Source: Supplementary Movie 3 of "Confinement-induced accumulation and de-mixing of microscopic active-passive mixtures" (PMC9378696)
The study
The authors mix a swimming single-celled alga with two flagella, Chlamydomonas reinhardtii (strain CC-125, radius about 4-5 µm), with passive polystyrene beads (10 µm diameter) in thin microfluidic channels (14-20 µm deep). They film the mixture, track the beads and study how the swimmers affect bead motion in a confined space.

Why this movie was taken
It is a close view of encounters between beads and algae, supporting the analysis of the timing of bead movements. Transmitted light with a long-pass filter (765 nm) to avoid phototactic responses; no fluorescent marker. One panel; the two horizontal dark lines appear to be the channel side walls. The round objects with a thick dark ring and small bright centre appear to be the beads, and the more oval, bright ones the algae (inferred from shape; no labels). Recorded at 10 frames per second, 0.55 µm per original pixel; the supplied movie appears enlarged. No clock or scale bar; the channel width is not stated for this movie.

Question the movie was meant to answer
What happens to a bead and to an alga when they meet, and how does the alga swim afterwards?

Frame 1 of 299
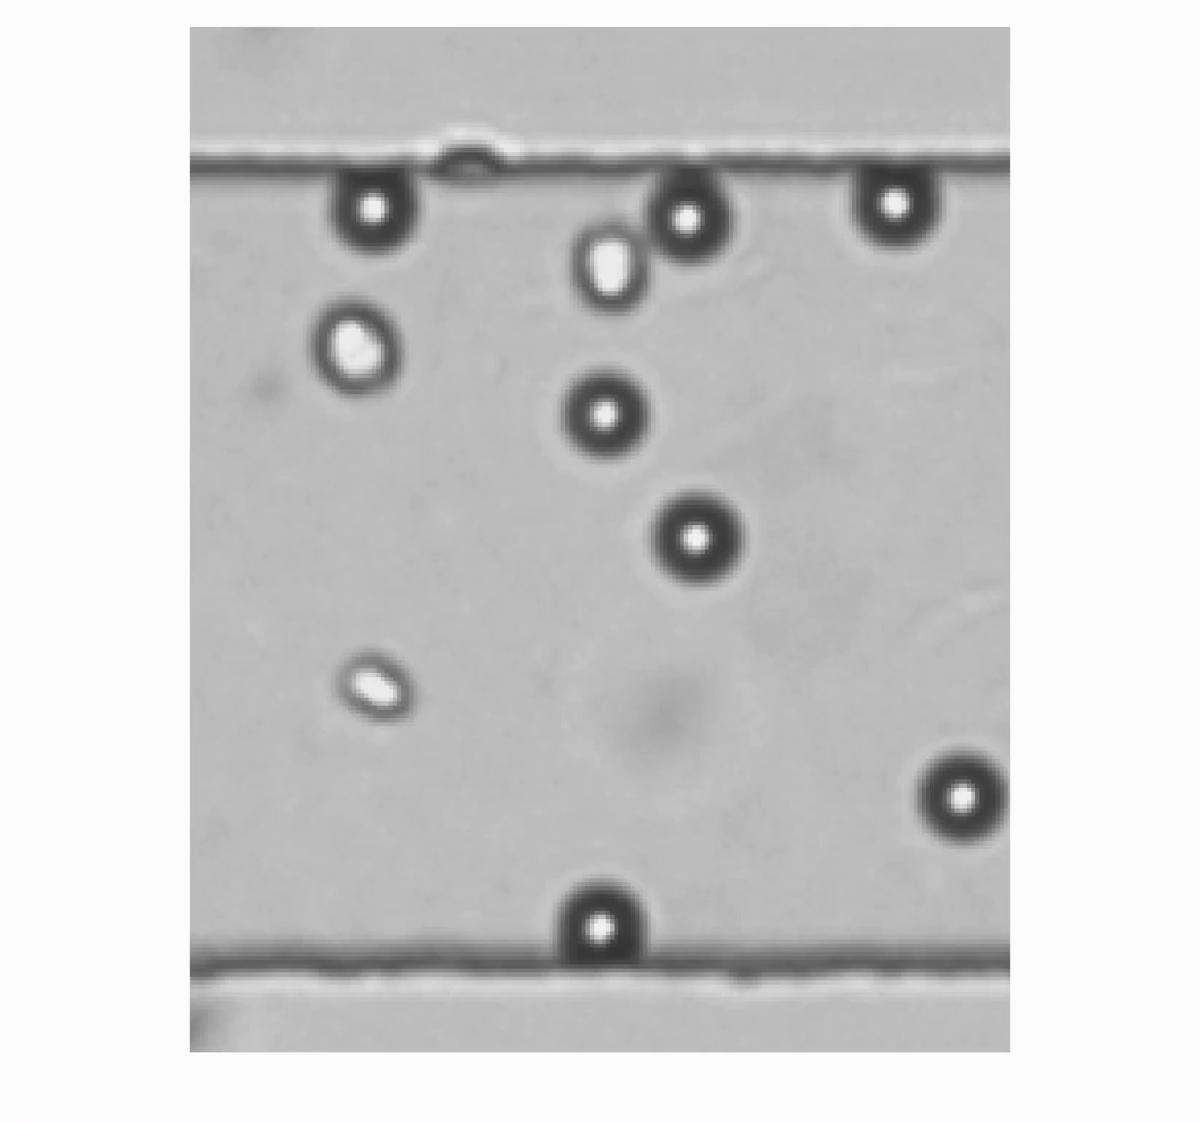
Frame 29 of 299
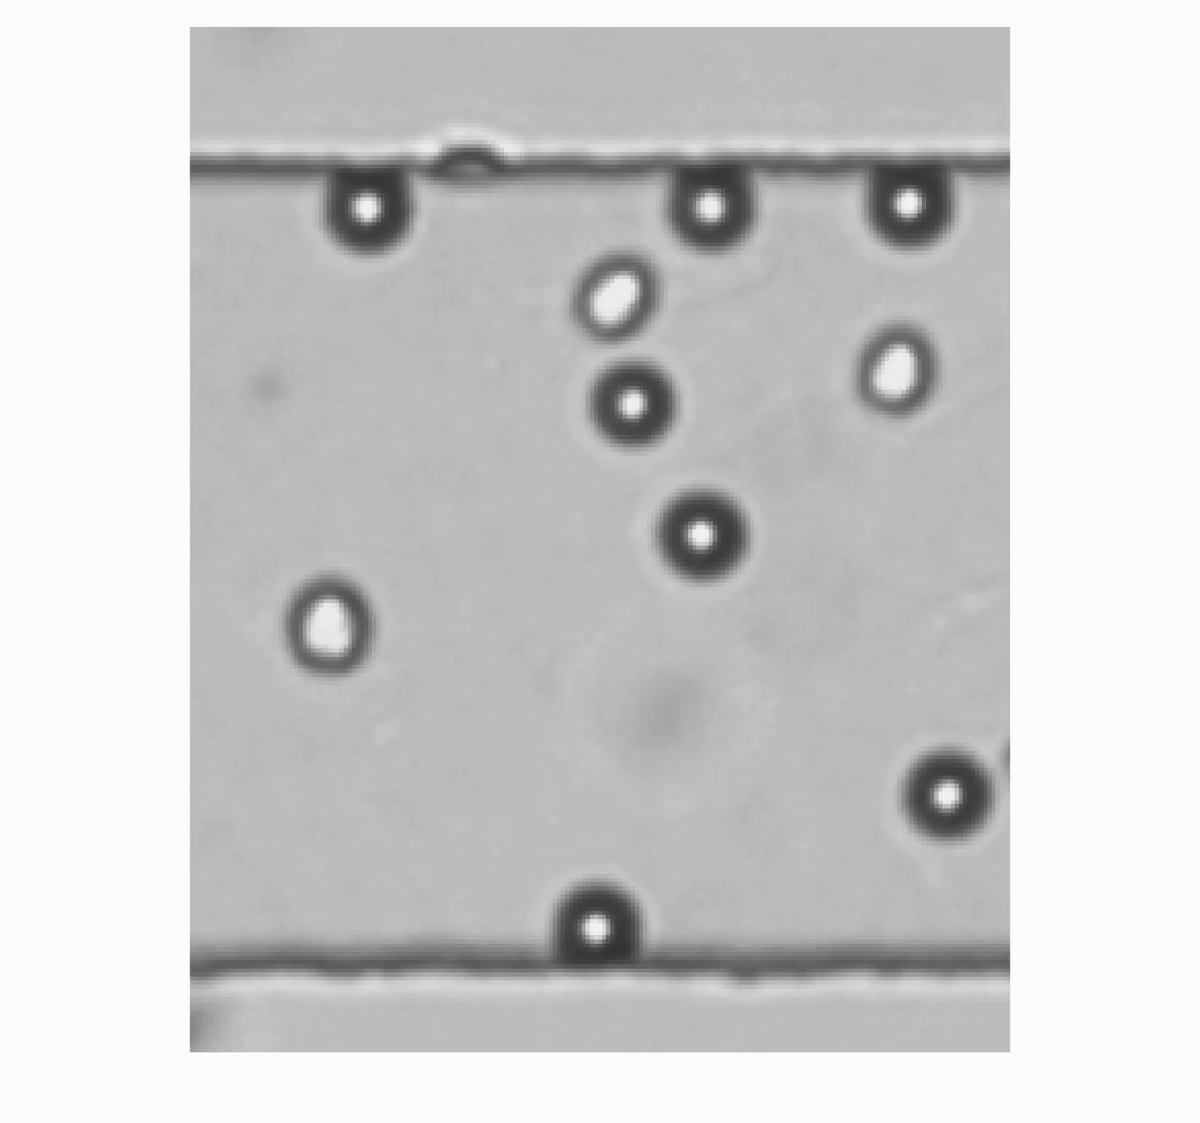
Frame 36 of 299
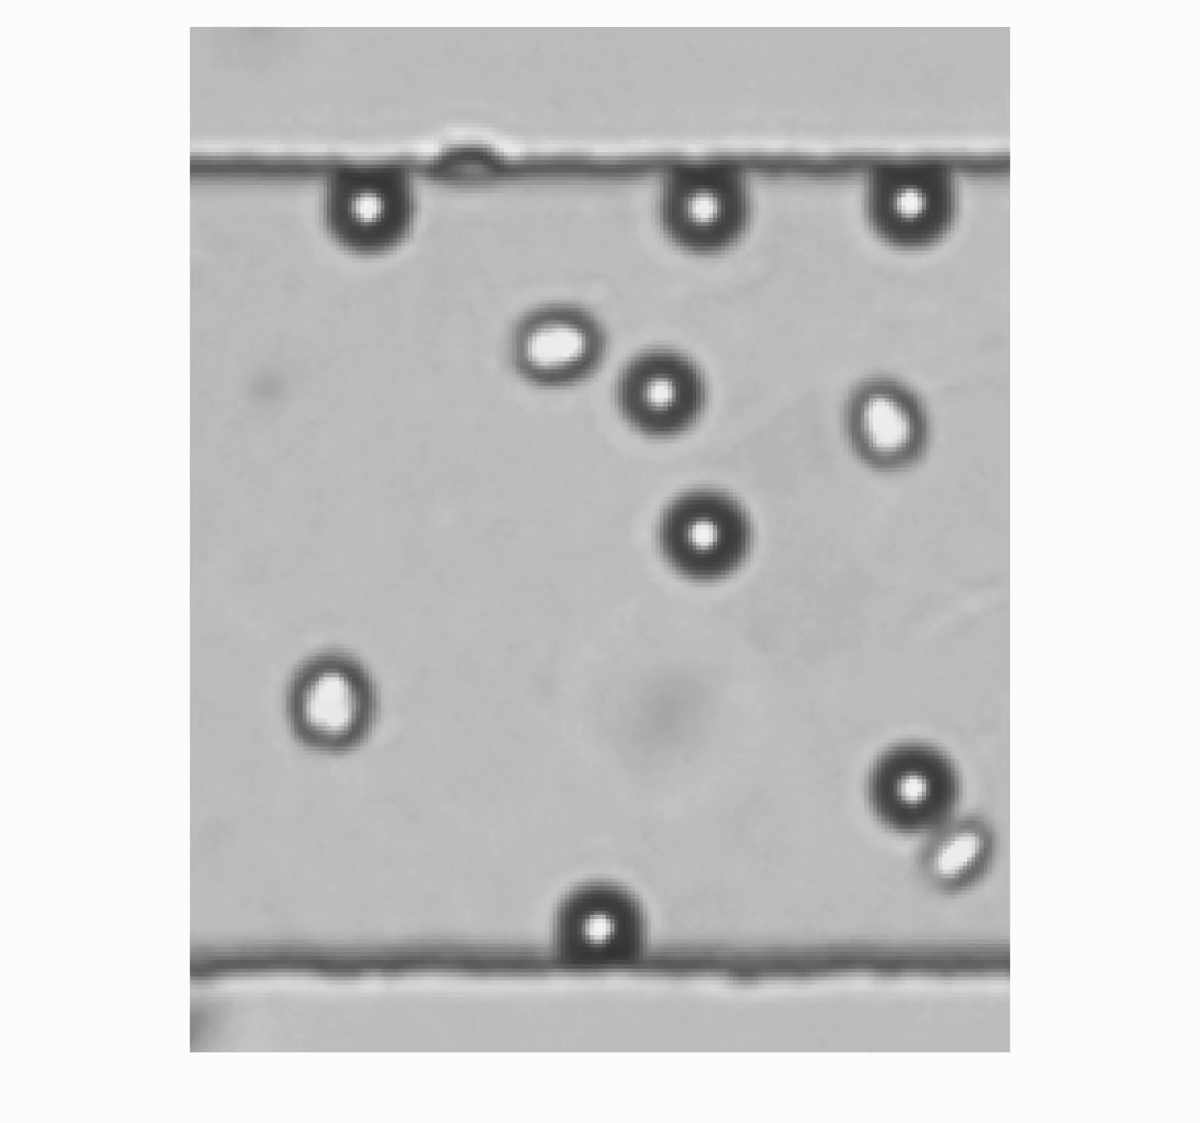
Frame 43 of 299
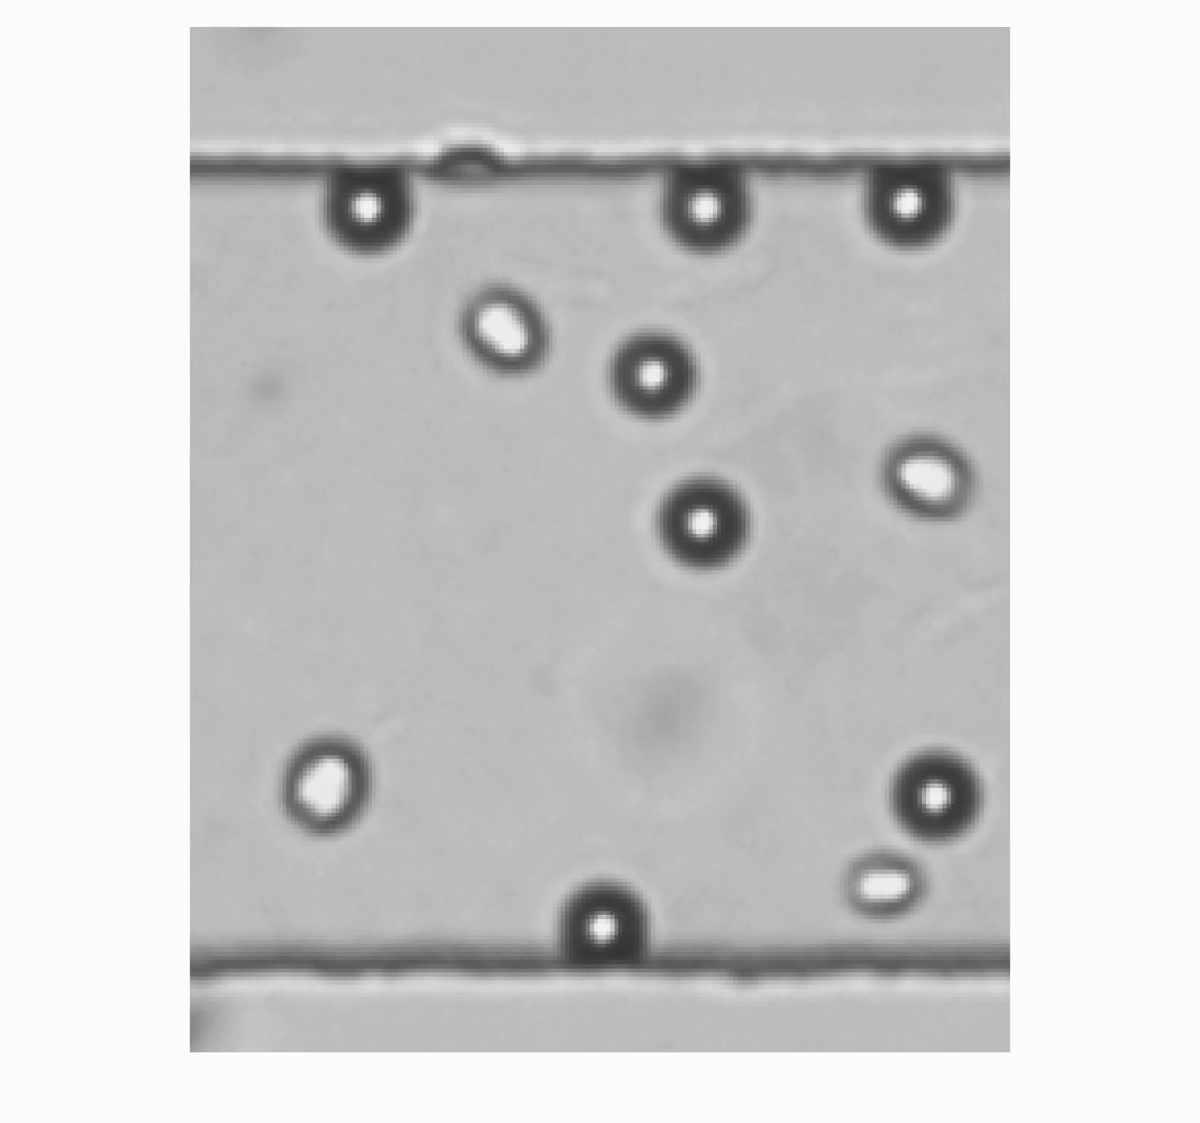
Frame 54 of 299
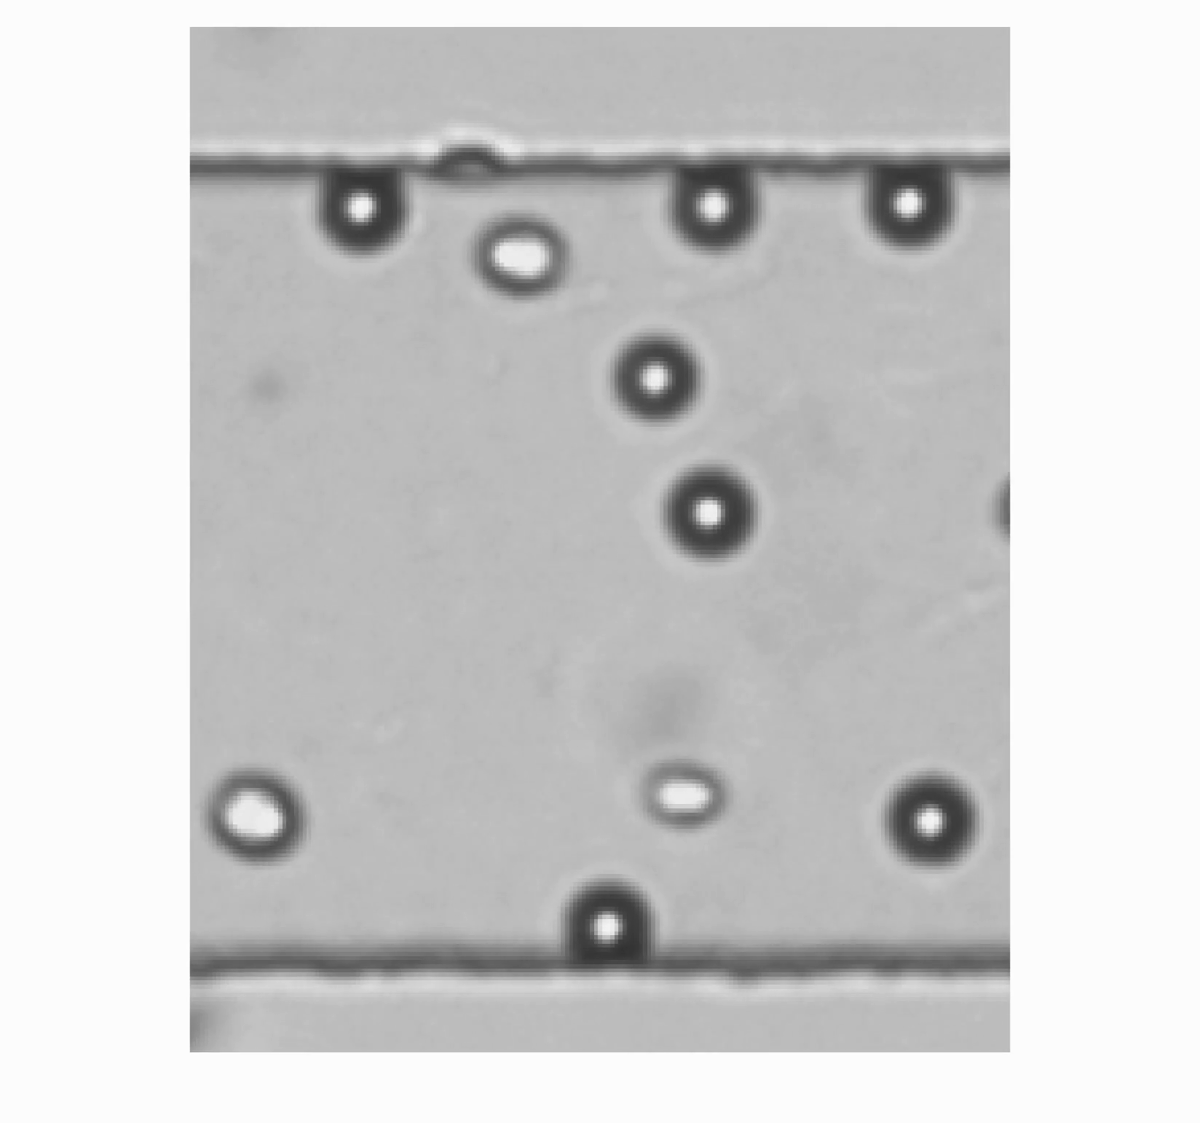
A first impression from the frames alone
Larger algae mostly curve in the same sense (clockwise as viewed), not only the first alga. Seen: the first alga turns clockwise almost throughout. The largest alga does the same (down, along the far wall, up, back along the channel in frames 36-77; again in 196-246), as do the newcomer (frames 94-137) and the smaller coupled cell (frames 205-239). The fourth alga (frames 18-52) curves the other way. Established: unequal beating of the two flagella gives confined cells chiral paths. Inference: in a symmetric flat gap either sense should be equally likely from above, so a shared sense would need a broken top-bottom symmetry. Examples are cells preferring the floor or ceiling, a preferred roll orientation, or a weak vertical cue. The notes described persistent handedness for one cell only.

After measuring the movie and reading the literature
Shared clockwise turning of algae is unproven
Four of the five larger algae that visibly curve in this clip turn clockwise, but five cells are too few to show a shared preference, and the one companion movie that could be tested shows no clockwise majority and leans the other way at some settings.

Three tests that would decide this claim could not be run: inverting the chamber, measuring height in the gap, and following many independent cells. The one replicate available came out against a common clockwise sense.

The turns themselves are real. Four of the five larger curving algae turn clockwise on screen: the first alga by three full turns, the largest in two sweeps of about 260-275 degrees, the newcomer by 165 degrees and the smaller coupled cell by 152 degrees. The fourth alga, similar in size, turns 149 degrees the other way, and a small cell loops anticlockwise. The largest alga has no net turn in frames 1-36 and 77-130. Its late sweep and the coupled cell's turn happen within 13 um of another cell, so "open fluid" fails for those.

Four of five has p = 0.375, and four of six 0.69. Agreement of this kind needs no shared cause.

Supplementary Movie 2 gives many more tracks. With objects >20 um away and walls >17 um, 39 tracks are clockwise and 42 anticlockwise, and the mean turn is indistinguishable from zero. This is not proof of balance. At looser limits Movie 2 leans anticlockwise (40:62 at 12 um), strongly so among tracks turning more than half a turn (6:27), and in small cells (8:23, p = 0.011). The lean shrinks at 20 um to 18:25, 4:8 and 7:6. Limits were explored afterwards, tracks re-count cells, and the 0.5 s sampling misses tight loops like those of the small cell in the main movie. Either way, Movie 2 offers no clockwise majority. Turning sense does persist within tracks (52 of 78, p = 0.004), so runs of same-sense turning by single cells are expected.

A preferred circling sense in confined Chlamydomonas is already published: predominantly anticlockwise in red light and clockwise in white light, with the same symmetry argument (PMC9683786). A one-flagellum mutant turns anticlockwise in 44 of 46 cells (PMC12053360). What would be new is only a bias in a straight flat channel, which these movies do not establish.

In the parts I read, the source paper does not discuss turning sense. Its Figs 3 and 4 and the supplementary figure pages were read as captions only.

Seen: the turns of nine tracked algae, the 4-of-5 count, and no clockwise majority in Movie 2. Inferred: coincidence in Movie 3. Untested: flagellar cause, height, viewing side and any population beyond these two movies.

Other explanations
1. A real shared clockwise sense from broken up-down symmetry. For: 4 of 5 cells. Against: not significant; 0 of 1 other movie; two of the four clockwise cells have their cited late turns close to neighbours or a wall. In Movie 2 turning is uncorrelated with ring darkness (rho -0.01, p = 0.94) and with size (rho 0.07, p = 0.54), but ring and size are confounded (-0.85), so height is effectively untested. About 5%.
2. A weak anticlockwise population bias, the sense published for red light; it would leave Movie 3's agreement a coincidence. For (Movie 2, clockwise:anticlockwise tracks): 41:68 at 10 um, 40:62 at 12 um, 31:44 at 15 um; turning more than half a turn 8:30, 6:27 and 8:18 at the same limits; small cells 9:25 (p = 0.009) and 8:23 (p = 0.011); faint-ring cells 5:20 (p = 0.004). Against: at 20 um it is 18:25, and 4:8 for strong turners; small cells 7:6; larger cells 12:18; limits were chosen after the fact and not corrected for multiple tests; cells are re-counted; the all-track mean interval includes zero. Unresolved, about 30%, and opposite to the claim. It overlaps with the best explanation.
3. Steering by walls, beads and neighbours. For: the T1 and T5 late bouts. Against: T1 f36-77 turns 275 deg with beads >39, walls >18 and cells >19 um away; T0 is 95% clockwise when well clear. Contributes to about 2 of the 4 cells; sole cause about 15%.

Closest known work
Nearest, passages opened: PMC9683786. Single C. reinhardtii in circular traps circle persistently, predominantly anticlockwise from above in red light and clockwise in white light, with a left-right flagellar asymmetry model and the same symmetry argument. Same: confined C. reinhardtii, persistent circling, a preferred sense. Differs: round traps, mostly boundary circling, faster cells, and its red-light sense is opposite to Movie 3 as displayed (viewing side of Movie 3 unknown). Left as new: only whether such a preference exists in a straight flat channel, which these movies do not settle.
PMC12053360 (opened): one-flagellum uni1 mutant, 44 of 46 live cells anticlockwise from above. Differs: mutant, rotating nearly in place.
PMC8758135 (opened): wild type in 10 and 30 um gaps, slower and more tortuous; no turning bias in the passages read.
PMC7617974 (abstract only): non-planar beating produces axial rotation. PMC11140416 (abstract only): swimming modes of strongly confined C. reinhardtii; turning sense not checked.

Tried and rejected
Movie 1 tracking: cells are faint and crowded at about 2.5 um per pixel and could not be followed between kept frames. First Movie 2 tracker: step limits too tight, replaced. The second tracker leaves 1515 tracks, with 55% of detections in tracks of at least 8 points, so cell identity is not kept. Movie 2 timing assumes one file frame is 0.1 s; the resulting median speed is 14.6 um/s against about 10-24 in the main movie. Size and ring contrast as a cause of sense: no correlation. Small and faint-ring anticlockwise excess: reported, but post hoc and gone or weak at stricter limits. Mirror check: Movie 1 labels read the right way round, which does not establish Movie 3's viewing side.

